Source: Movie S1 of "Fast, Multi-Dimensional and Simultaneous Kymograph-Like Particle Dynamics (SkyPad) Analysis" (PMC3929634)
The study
The authors wrote a spreadsheet add-in that takes the tracked coordinates of particles and measures how they move. They test it on nuclei in cultured muscle cells, comparing it with the usual manual kymograph analysis. The cells are mouse C2C12 muscle cells, switched to low-serum medium so that they form myotubes (long muscle cells with many nuclei).

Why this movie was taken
It supplies the example nucleus used to compare the two methods. Nuclei are green (GFP-H1), laid over a grey image of the cells. There is a single panel, and a white arrow marks the nucleus being analysed. No drug or genetic treatment is mentioned. The printed clock (hours:minutes) runs from 00:00 to 07:30 over 31 frames, which works out at about 15 min per frame. The printed scale bar is 15 µm.

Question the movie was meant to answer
How does the position of the arrowed nucleus in its myotube change, if at all, over the recording?

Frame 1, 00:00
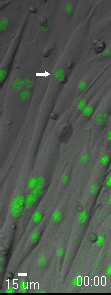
These are C2C12 muscle cells in low-serum medium, where myoblasts leave the cell cycle, align and fuse into myotubes, so that many nuclei share one cytoplasm. GFP-H1, a linker histone bound to chromatin, marks the nuclei, while the grey image shows the cell borders. In other work on cultured myotubes, dynein with Cdc42, Par6 and Par3 draws newly fused nuclei toward the cell centre, and kinesin-1 with MAP7 then spaces them along the tube (PMC3859928); microtubules growing from the nuclear envelope are also needed (PMC5640514). The recording asks whether the arrowed nucleus travels along its myotube, and if so how fast, how steadily and in which direction.

The culture is already partly differentiated: long, parallel cells fill the field, and closely packed nuclei form two groups, as expected in fused cells. Single nuclei among them may belong to unfused myoblasts or to thin myotubes. The arrowed nucleus lies alone in a long cell, nearly 200 µm or more from those groups. The cell's long axis runs toward the left one, so it probably shares that cytoplasm, but overlapping borders leave this uncertain. It could be a recently added nucleus awaiting centration or one already spread outward; a single frame cannot reveal motion.

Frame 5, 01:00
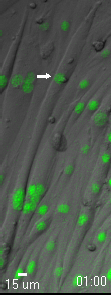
The arrowed nucleus has so far made only a small advance, about 5 µm along its cell toward the grouped nuclei, mostly between 00:15 and 00:30. Surface debris shifts by similar amounts, so sustained transport is not yet shown.

The two nuclear groups move in opposite directions: the left one goes roughly 11 µm toward the arrowed nucleus, the right one about 10 µm away. A furrow now clearly separates them, which suggests they lie in different myotubes sliding past each other or carrying nuclei in opposite directions. The arrowed cell appears to run into the left tube, and that gap has narrowed by about 16 µm, mainly because the group moved. Motor-driven centration or movement of the whole tube could explain this.

Several lone nuclei travel farther, 15–30 µm in the hour and often in opposing directions. They are probably carried by crawling myoblasts, since C2C12 cells commonly migrate at such speeds. I see no clear fusion.

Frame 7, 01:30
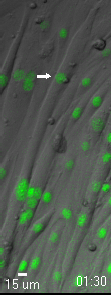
The arrowed nucleus is nearly stationary in its cell: it shifts only about 2 µm, slightly away from the left nuclear group, so its earlier small advance has not become sustained transport. The left group itself keeps moving toward it, about 17 µm in 30 min (roughly 0.6 µm/min), faster in the second half, and closes the gap to about 200 µm. A dark particle beside that group moves the same way, though less far, which hints that part of this motion is the whole tube sliding, not motors hauling nuclei through it.

The right group is loosening. Its lower two nuclei separate from the upper three, moving about 15 µm down the tube after 01:15 while the upper ones barely shift. Because the nuclei separate, rigid sliding cannot explain this; microtubule motors spreading the nuclei, or local stretching of the tube, could.

A lone nucleus just across a furrow from that group moves over 20 µm the opposite way, probably in a crawling myoblast.

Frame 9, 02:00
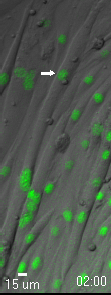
The arrowed nucleus makes a short step away from the left nuclear group, about 7 µm between 01:30 and 01:45, then pauses. It separates from a particle beside it, but a second particle ahead of it on the same cell moves about 10 µm the same way over the half hour, so local stretching of the cell may carry the nucleus. This undoes its earlier small advance, which fits a nucleus pulled by opposing motors or passively displaced better than steady centration.

The left group keeps coming at about 0.6 µm/min, covering some 18 µm and closing the gap to roughly 190 µm. The dark particle near it now stays put, which weakens my whole-tube sliding idea and favours transport through the cytoplasm, unless the particle sits on a neighbouring cell.

The right group has not kept loosening: its gap nearly closes, and its nuclei drift about 5 µm down the tube into a tighter file.

The lone nucleus across the furrow moves another 15 µm behind a thin process, supporting a crawling myoblast. In a nearby tapered cell the nucleus moves about 23 µm away from a nearly fixed tip, so it moves within the cell, perhaps before the tail retracts.

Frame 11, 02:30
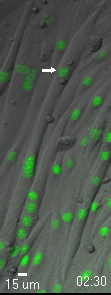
The right-hand myotube is now spreading its nuclei. Its five-nucleus file lengthens from about 55 to 100 µm, and the clump opens into separate, rounder nuclei 20–30 µm apart. The uppermost nucleus shifts only about 5 µm, while each one further down goes farther and the leader covers roughly 45 µm, mostly after 02:15. The tightening I reported at 02:00 was therefore brief. Such graded motion fits nuclei pushed apart by kinesin-1 and MAP7 on microtubules, but a stretching tube would produce it too.

The left group moves about 22 µm the other way as a compact cluster, slightly faster than before, so spacing is not happening in both tubes at once. Its gap to the arrowed nucleus falls to about 170 µm. The arrowed nucleus itself retreats another 5 µm from that group, nearly all before 02:15, again separating from the adjacent particle. Two steps the same way now suggest slow, intermittent drift rather than random jostling, and still no centration.

The lone nucleus across the furrow speeds up to about 34 µm in 30 min, consistent with a crawling myoblast.

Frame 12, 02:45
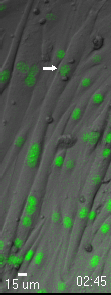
The left nuclear group accelerates, moving about 20 µm toward the arrowed nucleus in 15 min (about 1.3 µm/min, nearly double its earlier rate). It stays one compact cluster, and the dark particle farther along the tube does not move. That again favours nuclei hauled together through shared cytoplasm, probably by microtubule motors, though the particle may not belong to this tube. The gap falls to about 150 µm, almost entirely through the group's movement: the arrowed nucleus edges only about 2 µm away, too little to extend its drift convincingly.

In the right tube, the spreading becomes uneven. The lower nuclei run another 15 µm or more down the tube and crowd against a nucleus at its margin, while the upper three close up as the topmost moves about 7 µm toward a nearly stationary third. The third-to-fourth spacing widens from roughly 23 to 38 µm. Uniform stretching would not pack one part while opening another, so my tube-stretching alternative weakens; nuclei are probably moved separately, by local forces. A slender neighbouring cell carries its nucleus about 13 µm the opposite way.

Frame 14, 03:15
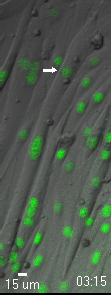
The left nuclear group keeps approaching the arrowed nucleus, but its burst has ended: it moves only about 4 µm by 03:00, then 10 µm by 03:15, still as one compact cluster. The dark particle ahead of it shifts slightly the opposite way, again favouring transport through the cytoplasm over whole-tube sliding. Stop-and-go speed fits motors pulling intermittently or varying resistance. The arrowed nucleus shifts about 4 µm, mostly across its cell and no more than the particle beside it, so its earlier drift has stalled. The gap is now near 140 µm.

In the right tube, the upper nuclei stay packed and the fourth holds its place, so spreading has paused there. Two nuclei crowded side by side at its lower margin instead line up end to end, about 18 µm apart, probably by repelling each other within a narrow tube, if they share one.

The slender neighbour's nucleus accelerates, moving about 31 µm along a tapered process whose tip barely advances, so it is translocating within the cell.

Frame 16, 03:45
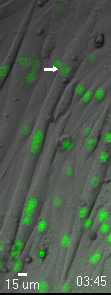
A cell near the lower end of the right-hand tube appears to be dying by apoptosis. By 03:30 a cell there has rounded up and its GFP-H1 chromatin has collapsed into a small bright mass. By 03:45 the nucleus is a compact ball beside granular debris. Mitotic rounding also condenses chromatin, but the shrinkage and fragments argue against it. In other work, a fraction of C2C12 myoblasts undergoes apoptosis after the switch to differentiation medium (PMC7206035). It was probably the lone nucleus trailing the slender neighbour, whose own nucleus advances about 19 µm, then nearly stops.

The arrowed nucleus shifts only about 2–3 µm, comparable to nearby particles, so it remains parked. The left group still approaches, slower, about 10 µm in 30 min, narrowing the gap to roughly 130 µm. The dark particle ahead moves perhaps 5 µm the same way, so some tube sliding remains possible.

In the right tube, the upper three stay packed while the fourth and fifth close to about 16 µm, so spacing is not simple repulsion, as I suggested at 03:15.

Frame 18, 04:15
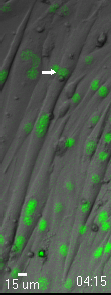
The left nuclear group speeds up again, moving about 28 µm toward the arrowed nucleus, faster before 04:00 (roughly 1.1 µm/min) than after. It stays compact and draws level with the dark particle, which shifts about 5 µm, strengthening the case for nuclei hauled through the cytoplasm rather than whole-tube sliding.

The arrowed nucleus is no longer parked. After 04:00 it steps about 5 µm toward the group, while the particles beside and ahead of it move less, and the gap falls to about 95 µm. This reverses its earlier retreat. A second nucleus now lies close beside it and moves about 7 µm the same way, but a visible border runs between the two, so it probably belongs to a neighbouring cell and is not being drawn through the same cytoplasm. One step does not establish sustained transport.

In the right tube, the fourth and fifth nuclei turn back about 8 µm toward the stationary upper three, so the spreading partly reverses. The dying nucleus stays a small, condensed ball without recovering, consistent with apoptosis.

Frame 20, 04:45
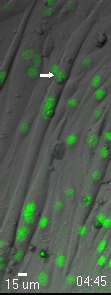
The arrowed nucleus continues about 7 µm toward the left nuclear group, faster before 04:30 than after, but its cell may be carrying it. A particle ahead of it on the same cell moves about 9 µm the same way, and the adjacent particle about 5 µm, so transport through the cytoplasm is not shown. The second nucleus, across the border, stays nearly still, so this movement belongs to the arrowed cell.

The left group approaches steadily, covering about 31 µm at roughly 1 µm/min, and the gap falls to about 56 µm. Its nuclei pass the dark particle, which moves only about 5 µm and now overlies their trailing end. This further favours motors hauling the cluster through the cytoplasm. The group now lies between the same two borders as the arrowed nucleus, with no boundary visible across the gap, so they probably share one tube; mutual approach would then fit centration, or shortening of that cell.

In the right tube, spreading largely reverses: the fourth and fifth nuclei move about 17 µm back to the nearly stationary upper three, followed by another nucleus covering about 27 µm. The earlier spacing was therefore not stable.

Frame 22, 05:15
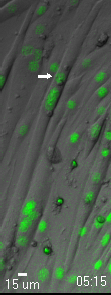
The arrowed nucleus slows to a halt: it gains about 3 µm toward the left nuclear group by 05:00, then none. The particle ahead of it keeps drifting toward it, about 11 µm over the half hour, so nucleus and cell surface or cytoplasm no longer move together. The group keeps coming as a compact cluster, but at half its earlier rate (about 15 µm, 0.5 µm/min), leaving about 38 µm between centres and only a few µm between edges. It clears the dark particle, now behind it and nearly still, which again favours transport through the cytoplasm.

In the right tube, spacing gives way to clustering: the fourth and fifth nuclei move about 16 µm up to abut the upper ones, and the trailing nucleus follows about 26 µm. Dynein-driven gathering could do this.

Two more cells appear to die by apoptosis, one by 05:00 and a neighbour by 05:15. Each previously had a dim, spread nucleus; now its GFP-H1 chromatin is a small bright ball beside granular debris. They were probably unfused myoblasts.

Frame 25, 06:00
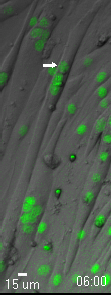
The arrowed nucleus reverses and now travels ahead of the left nuclear group, moving about 19 µm at a steady 0.4–0.5 µm/min. A particle that lay ahead of it still drifts the other way and is level with it by 05:30, so the nucleus is now moving within its cell. The group closes to near contact by 05:30 but slows, covering about 13, 9 and then 3–4 µm or less per frame. Contact could push the nucleus, but it outpaces the group at the end, so motors pulling both the same way also fit. This weakens my idea of mutual centration. Part of the motion may be tube movement, since the dark particle behind shifts about 10 µm too. The second nucleus moves about 8 µm the opposite way across a visible border, so it probably belongs to another cell.

In a broad neighbouring cell, four nuclei gather: three move 30–35 µm toward a fourth. A brighter nucleus passes about 23 µm the opposite way along that cell's border, so it probably belongs to an adjoining cell. In the right tube, the trailing nucleus joins the cluster, then nearly stops. Such convergence fits dynein-driven gathering, if the nuclei in each cluster share cytoplasm.

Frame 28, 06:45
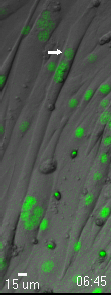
The arrowed nucleus is now in sustained transport, moving as a convoy with the left nuclear group. It advances about 22–24 µm in the direction of its 05:15–06:00 travel, at roughly 0.4, 0.7 and 0.5 µm/min. The group covers about 22 µm and surges in the same middle interval, keeping the gap between centres near 30 µm. The dark particle behind stays almost fixed, so tube movement explains little of this. Matched speeds suggest one shared cytoplasm, with microtubule motors hauling all these nuclei the same way, though the group could still push the leader. The nuclei within the group overlap more and rearrange as they travel.

In the broad neighbouring cell, the four gathering nuclei pack tighter and move 13–18 µm, while the brighter nucleus beside them leaves about 20 µm the opposite way along an adjacent slender cell. The right tube's cluster stays put, slightly more compact.

Near the lower margin, another cell shows condensed chromatin and granular debris by 06:45, probably apoptosis.

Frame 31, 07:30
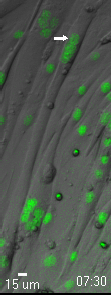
The arrowed nucleus keeps travelling ahead of the left group, another 25 µm or so in the same direction (about 0.6, 0.4 and 0.6 µm/min). The group moves faster, about 34 µm with the same mid-interval slowing, so the gap between centres falls from about 33 to 24 µm and the nuclei end in one touching file. Shared pauses suggest common cytoplasm and motors, though pushing from behind now looks more plausible than at 06:45. The dark particle farther back shifts only about 3 µm, so the tube is not sliding wholesale. Granules emerge just behind the group; they are probably the particles that earlier lay beside and ahead of the arrowed nucleus, so the nuclei have passed them. They follow about 16 µm, half the group's distance, perhaps drawn along with cytoplasm.

Overall, the nucleus wanders for five hours, then covers nearly 70 µm in directed transport after the group arrives.

Two lone nuclei pass in opposite directions (about 27 and 38 µm), probably in separate crawling cells. One dying cell loses its GFP-H1 signal by 07:30, consistent with late breakdown or chromatin leaving focus.

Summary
Differentiating C2C12 myoblasts fuse into myotubes, where nuclei share cytoplasm. In other work, dynein, kinesin-1, MAP7 and microtubules move them (PMC3859928). GFP-H1 shows nuclear positions here but not the motors or fusion itself.

From 00:00, a compact nuclear group in the left tube travels toward the lone arrowed nucleus, covering roughly 265 µm by 07:30, mostly at 0.5–1.3 µm/min. A dark particle on the tube, overtaken around 04:15–05:15, shifts only about 25 µm, which argues against the whole tube sliding. The arrowed nucleus makes small reversing steps until 05:15; then, with the group almost touching it, it moves off in the group's direction, and all end in one file. The start fits contact pushing, or motors acting in shared cytoplasm.

In the adjacent tube, nuclei spread at 02:15–02:45, then regather from about 04:15 and stay clustered, so spacing there is reversible. Meanwhile single nuclei travel in slender, probably migrating cells, and several cells condense their chromatin and appear to die from 03:30.

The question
The arrowed nucleus changes position in two phases. From 00:00 to 05:15 it wanders: after a 5 µm advance it retreats about 15 µm from the left group by 03:45, returns after 04:00, and at 05:15 lies within about 5 µm of its start. A particle ahead of it on the same cell shares much of this wandering, so the cell may be carrying the nucleus. From 05:15 to 07:30 it travels nearly 70 µm along the tube in one direction, about 0.5 µm/min, just ahead of the group.

The movie answers the positional question clearly; 00:00, 03:45, 05:15 and 07:30 show it best. It largely supports movement within the myotube in the second phase: the nucleus passes a nearby particle while the one farther back stays almost fixed after 06:00, and from about 04:45 nucleus and group lie between the same two borders. The tube's ends are not seen. It does not identify the force.

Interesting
1. The arrowed nucleus departs as the group reaches it, and their speeds then partly match. The group may push it, or share its motors and tracks. I am confident of the timing, not the cause. Laser-ablating the group's leading nucleus before contact, or imaging microtubules with kinesin-1 or dynein inhibited, would separate these.

2. Neighbouring tubes behave differently: one hauls a compact cluster while the other spreads and regathers its nuclei. Spacing may reflect a shifting balance between spreading and gathering forces. I am fairly sure of the reversal, provided those nuclei share one tube. A membrane marker would test continuity; MAP7 or dynein knockdown would test the balance.

3. Mononucleated-looking cells condense their chromatin at different times (03:30–06:45) while nearby clustered nuclei stay intact. In other work, differentiated C2C12 cells resist cytochrome c-induced death that kills myoblasts (PMC2658743), so fused cells here may be protected. Apoptosis is likely, but selectivity is uncertain with so few events. A live caspase-3 reporter with a myogenin marker, scored across many fields, would test it.

